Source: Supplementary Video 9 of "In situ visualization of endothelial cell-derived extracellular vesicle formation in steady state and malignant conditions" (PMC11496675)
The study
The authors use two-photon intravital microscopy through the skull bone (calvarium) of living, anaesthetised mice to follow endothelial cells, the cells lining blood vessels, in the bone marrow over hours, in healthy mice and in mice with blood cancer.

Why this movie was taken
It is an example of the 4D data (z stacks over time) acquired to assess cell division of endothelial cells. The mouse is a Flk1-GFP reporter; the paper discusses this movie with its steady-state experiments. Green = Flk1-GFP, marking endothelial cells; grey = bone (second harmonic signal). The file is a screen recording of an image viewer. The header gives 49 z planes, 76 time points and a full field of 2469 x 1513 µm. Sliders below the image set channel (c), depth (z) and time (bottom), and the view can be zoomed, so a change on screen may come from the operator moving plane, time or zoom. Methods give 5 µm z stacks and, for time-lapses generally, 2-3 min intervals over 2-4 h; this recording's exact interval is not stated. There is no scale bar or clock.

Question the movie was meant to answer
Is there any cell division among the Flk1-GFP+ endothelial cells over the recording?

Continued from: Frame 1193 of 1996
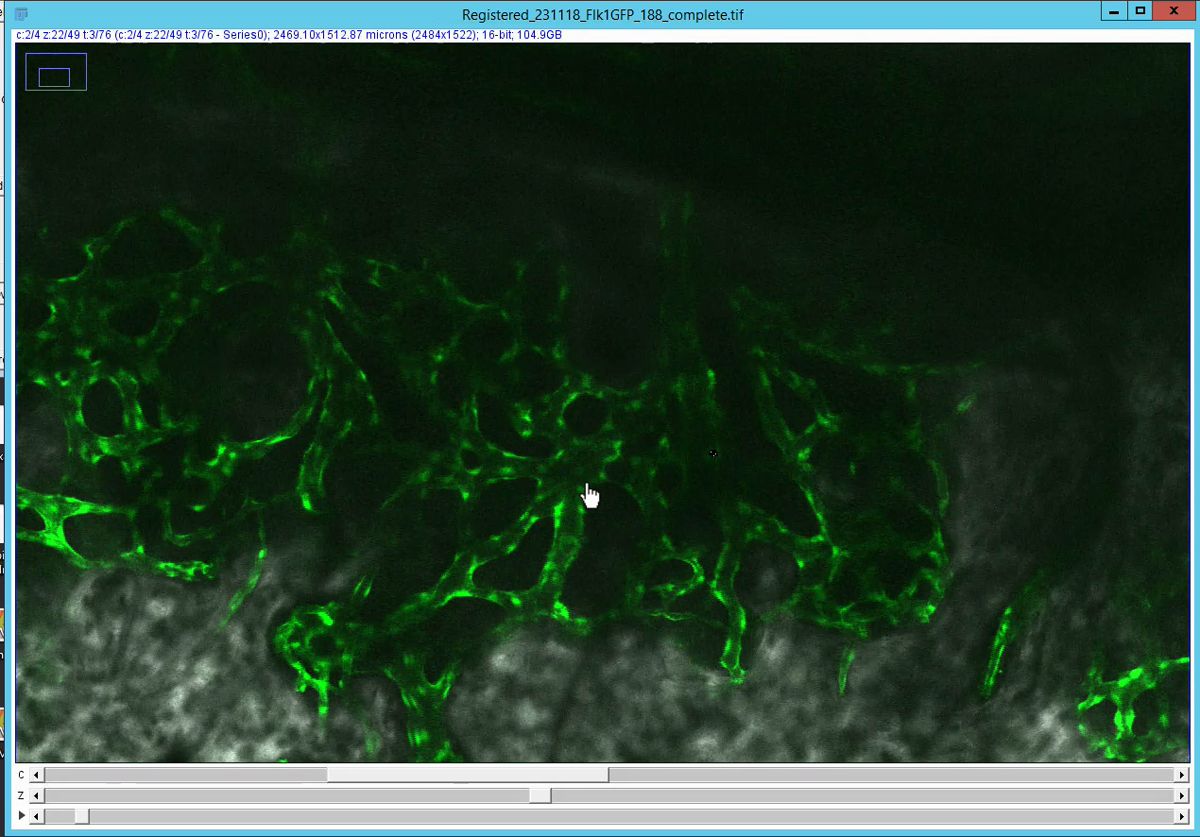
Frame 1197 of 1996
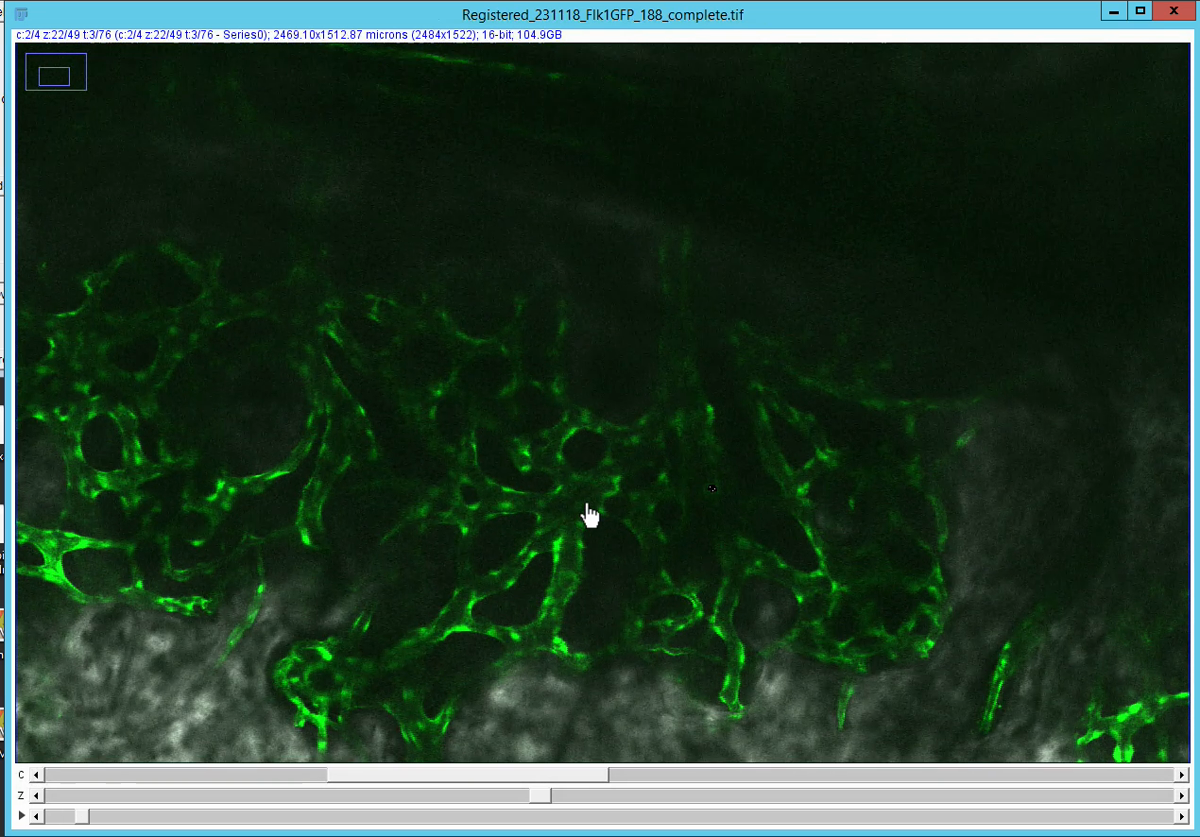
The endothelium shows no biological change, because this is still t3 in plane 22. The view has panned slightly toward the midline, and every sinusoid keeps its shape, including the ring-like cluster by the gap and the slender vessels in bone. Division cannot be judged without a step in time.

The pan does bring a thin Flk1-GFP strand along the midline band back into view. It is probably the strand that faded between t2 and t31, so its presence at t3 would place that loss later. Its cause is open: the marrow stayed within about one 5 µm plane over that time, so a local shift of the suture tissue or a change in the vessel fits better than depth drift of the whole field.

Between this strand and the sinusoid mesh lies a broad, nearly GFP-free zone, crossed only partway by two faint parallel walls leaving the mesh toward the midline. These probably flank the lumen of a wider collecting vessel, but no junction with the strand is visible in this plane. That fits the earlier idea that the midline strands are separate from the sinusoids, without proving it.

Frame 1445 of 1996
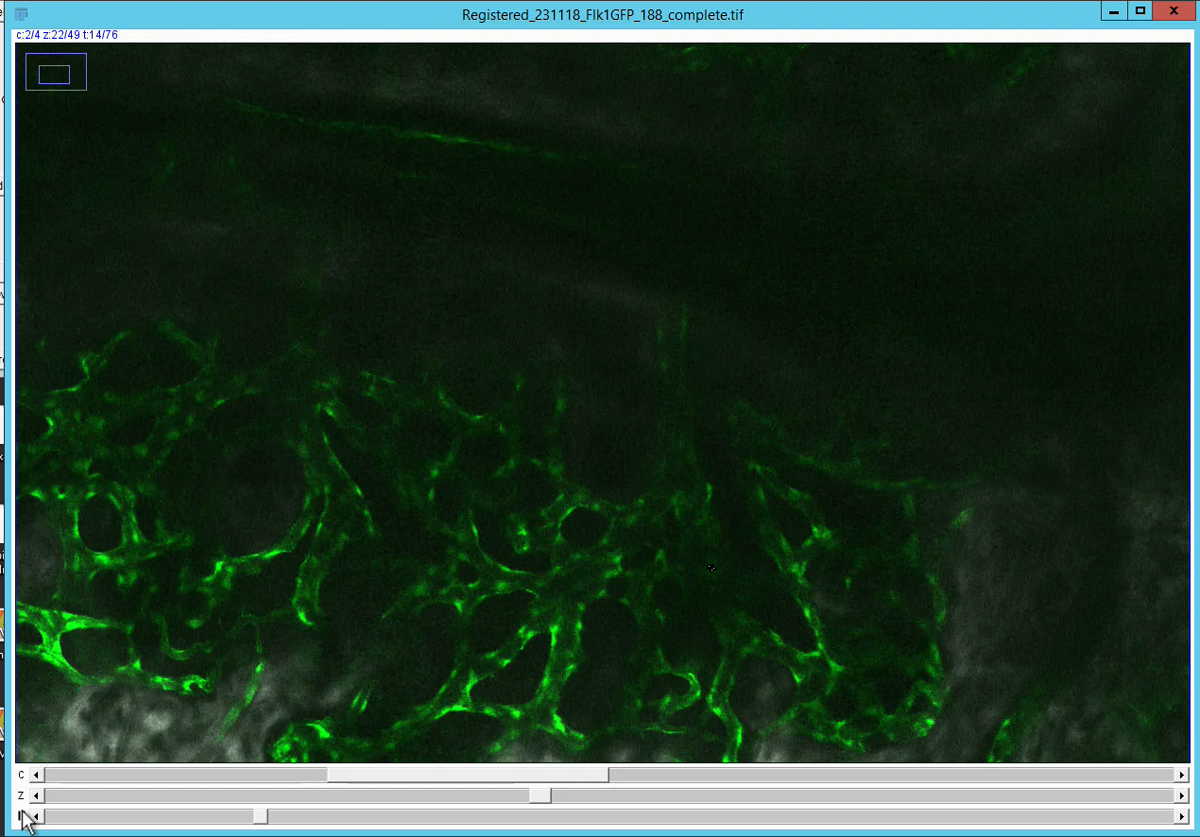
The sinusoidal endothelium remains structurally quiet from t3 to t14 in plane 22, probably 22-33 min. Once the pan is allowed for, the large loops, the paired walls of the wider vessels and the slender vessel in bone can all be matched, with no visible sprouting or regression, and about four in five bright wall bodies stay within some 6 µm. The bright body at the tip of the vessel beside the largest round marrow space stays elongated and single, about 6 by 14 µm, as expected of a flattened interphase cell or a vessel wall.

One wall cell does seem to change. Beneath a small ring of wall, diffuse signal at t3 gathers into a compact bright body, about 9 by 16 µm, by t14. No plane of the t1 stack near this depth holds such a body, so this is probably real gathering or bulging of the cell rather than drift. It is a candidate for mitotic rounding, with no pair yet.

One oval vessel outline near the bone margin becomes more hook-like, and some walls thin; slight depth drift or local shape change could explain these. The midline strand is about as bright at t14 as at t3, so its loss comes later.

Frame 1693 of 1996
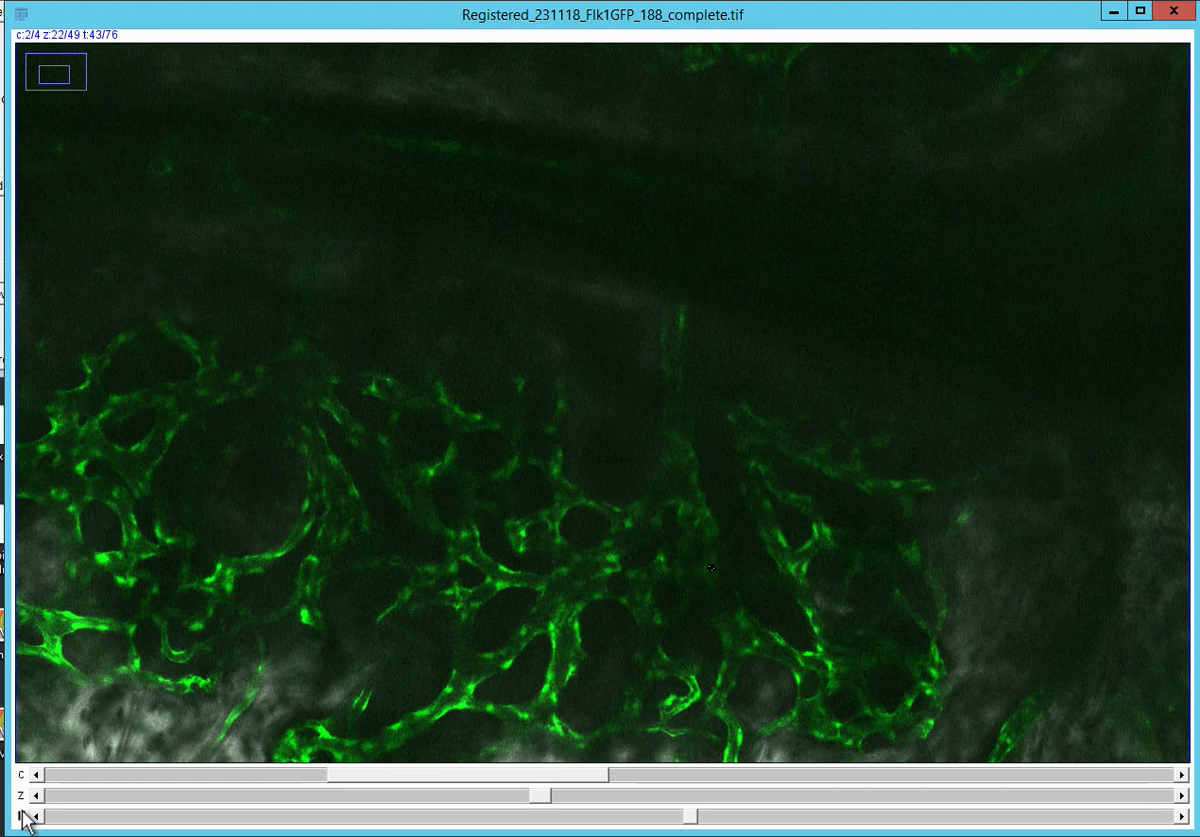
The sinusoidal endothelium keeps its layout from t14 to t43 in plane 22, probably 1-1.5 h, and no wall cell yields a lasting pair. The compact body beneath the small ring of wall stays bright and single throughout, about 10 by 16 µm. At the usual interval that is roughly an hour or more without separation, long for mitotic rounding, so it is probably a thick, nucleus-bearing part of one cell that has gathered here. The bright body at the vessel tip beside the large round marrow space also stays single and grows only a little wider.

At the foot of a wide sinusoid another compact body appears from about t25 and brightens. A similar spot lies one to four planes deeper in the t1 stack, so it may have entered the plane rather than formed.

The midline strand holds until about t24, then fades toward a trace. Meanwhile the marrow matches its original plane or one about 5 µm shallower, where the strand should look brighter, and the strand slides roughly 5-10 µm toward this marrow. Local movement of soft suture tissue is therefore likelier than drift of the whole field, though a change in the vessel remains possible. Division is unproven here, consistent with a largely quiescent endothelium.

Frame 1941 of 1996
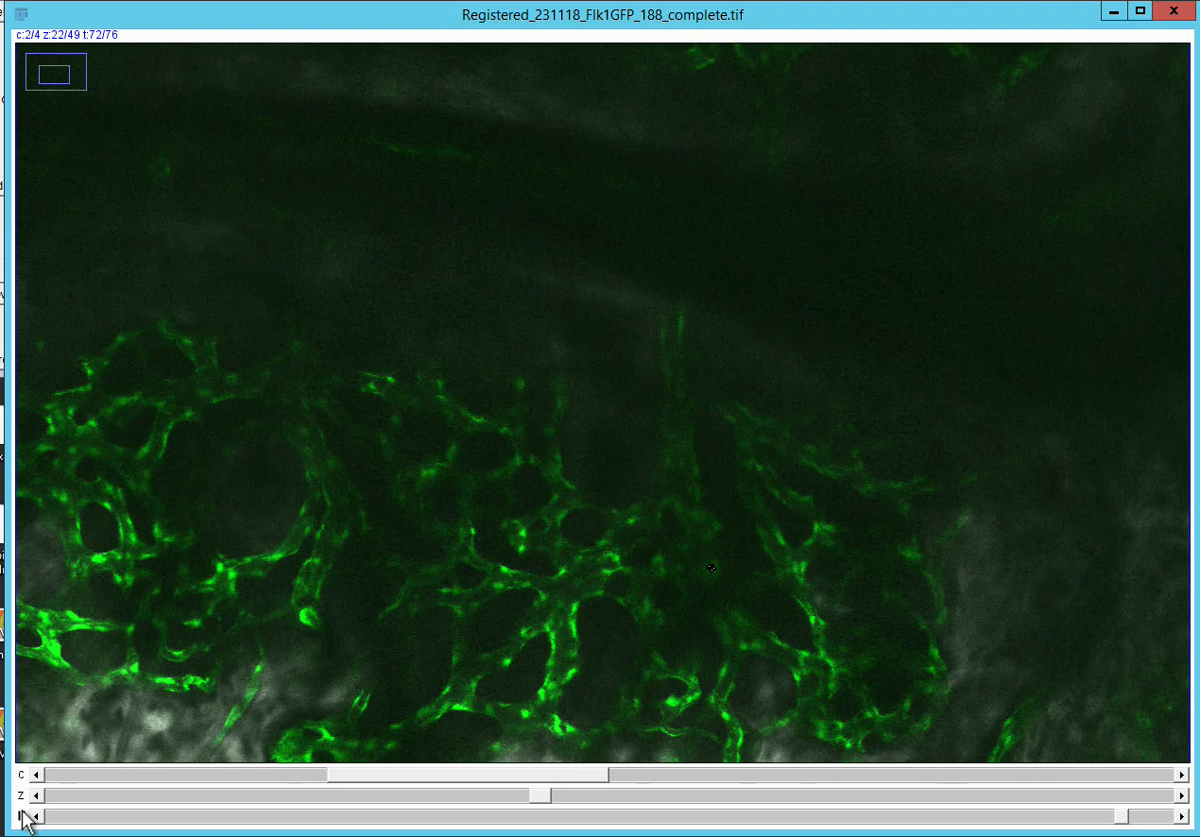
The sinusoidal endothelium keeps its architecture from t43 to t72 in plane 22, probably 1-1.5 h, but one site could hide a division. At the foot of a wide sinusoid, a compact body, roughly 8 by 11 µm, stays single until t60. From t61 it slides several micrometres against the wall and becomes irregular, and by about t71 two bright bodies lie some 13 µm apart. That order suits a cell splitting in two. However, a bright wall already lay where one body ends up, the body had been compact since about t25, which is long for a mitotic cell, and the t1 stack shows one- and two-spot patterns in neighbouring planes. It stays unproven.

The other candidates do not split. The body beneath the small ring of wall stays bright and single. The body at the vessel tip widens mainly between t60 and t63 and then forms a horseshoe around a dark core. At t1 it ran through at least seven planes, about 30 µm, so it is more likely vessel wall cut at a bend than a rounded cell.

The hook-shaped wall near the bone margin fades to a short arc, while the slender vessel in bone and the collecting vessel's paired walls remain. The midline strand is only a trace.

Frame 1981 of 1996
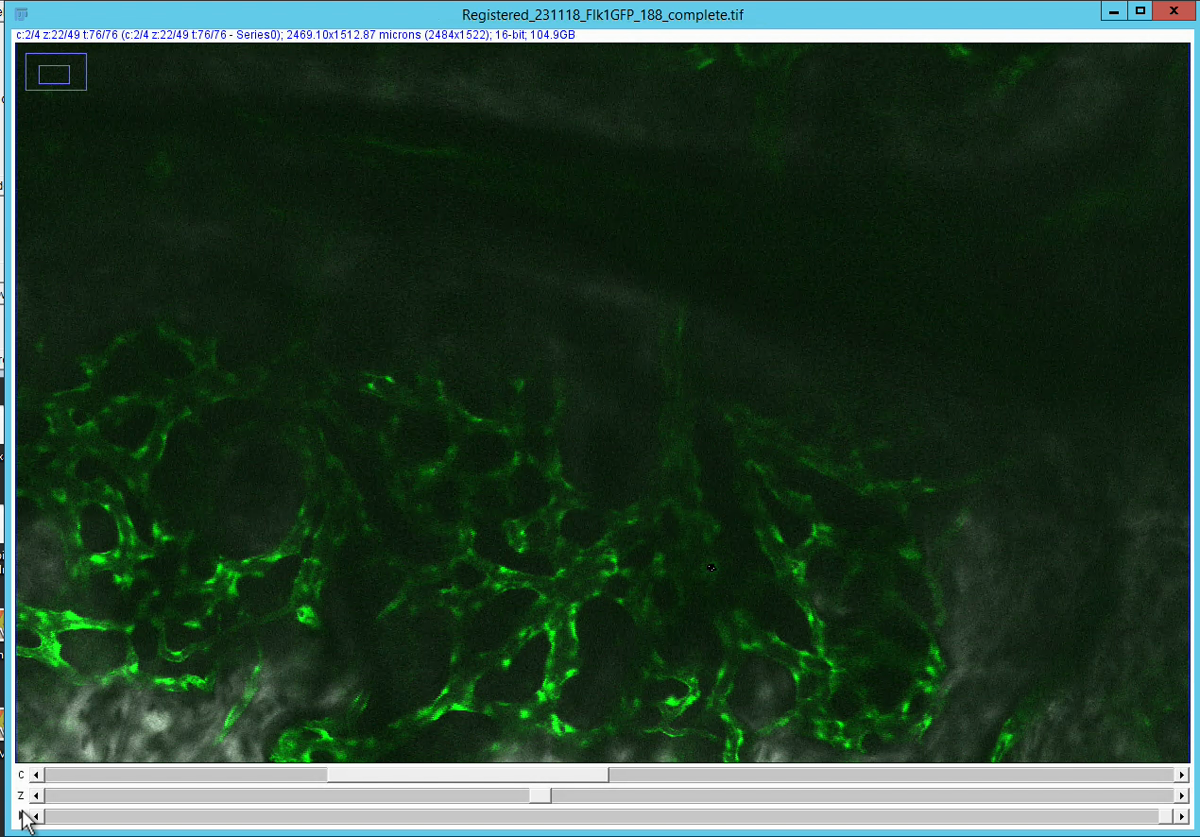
The sinusoidal endothelium reaches the last time point, t76, without a proven division in plane 22. The Flk1-GFP loops, the slender vessel in bone and most elongated wall bodies stay in place over what is probably 8-12 min. The two bodies at the foot of the wide sinusoid also remain, but a few time points are too short to tell daughters from neighbouring cells. The body at the vessel tip, now about 13 by 19 µm, is a bright rim around a darker centre, which favours a vessel bend cut across its lumen over a mitosis. The paired walls of the collecting vessel and some walls around the large round marrow space dim slightly, probably through small depth drift or noise.

Flattened, connected wall cells fit a mostly quiescent lining, but the null result has limits. Both passes replay the same data in one plane, so they are not independent. As a rough guess, following 100 cells for 3 h without a division would still allow each to divide about every four days, so the full 3D volume and more mice are needed to measure slow turnover.

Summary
Endothelial cells line a branching network of marrow sinusoids, which drain blood and let newly made blood cells enter the circulation. Flk1-GFP outlines these vessels in bony cavities on both sides of a nearly GFP-free midline band, probably a suture or large vein. At t1 (frames 1-229), moving through depth shows that apparently isolated vessel patches are often domes of shared, deeper networks. Signal nearly disappears by plane 38, so deeper cells cannot be judged.

From t2 to t76 in plane 22 (frames 537-1181, replayed closer in 1193-1981), the main loops and branches persist, with no clear sprouting or regression. At the usual 2-3 min interval this is about 2.5-4 h, though so wide and deep a field may have taken longer per time point. Depth drift is small, about one 5 µm plane either way. Within this stable layout the walls do change slowly: only about half of the bright wall bodies at t3 are still within some 6 µm of their place at t76. The picture fits a stable, mostly quiescent lining whose cells, or the tissue around them, still shift.

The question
I saw no proven endothelial division, and the movie answers the question only partly. The best evidence is the closer replay, t3 to t76 (frames 1193-1981). Three bodies deserved attention. One beneath a small ring of wall becomes compact by about t14 and stays single to t76. One at a vessel tip widens between t60 and t63 and becomes a rim around a dark core, probably a bend in a vessel. The third, at the foot of a wide sinusoid, is single until t60, becomes irregular, and is replaced by two bodies about 13 µm apart by t71-t76 (frames 1841-1981). This is the only sequence that resembles a division, but pre-existing wall, long earlier compactness and similar spots in neighbouring t1 planes leave it unproven. Only one of 49 planes was followed, no nuclear marker was shown, and both passes replay the same data. A rare division, or one outside this plane, could be missed.

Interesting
First, the thin Flk1-GFP strands along the midline band are brightest in shallow planes and show no visible junction with the sinusoids. One fades after about t24 while sliding roughly 5-10 µm toward the followed marrow, which itself stays within one plane. Suture tissue moving separately is my best guess; loss of GFP or collapse of that vessel is possible. I am moderately sure the strands are a separate bed. A perfused dye, arterial and venous markers, and 3D tracing through time would test this.

Second, slender vessels lie in or beside bone, one with paired walls and a dark core (frame 1193). They could link marrow with the bone surface, as channels elsewhere in the mouse skull do (PMC12447874), or be sinusoid edges cut by the plane. Confidence is low to moderate; tracing them through the stack with a flowing plasma dye would decide.

Third, the wall pattern drifts away from its starting state more than depth drift predicts: late time points match no t1 plane well, although the best match stays near plane 22. Wall cells may be changing shape or shifting, perhaps under anaesthesia or light exposure, or the marrow may be deforming locally. Confidence in a real change is moderate, in its cause low. Drift-corrected 3D tracking with nuclear and membrane markers, plus imaging only at the start and end, would test it.

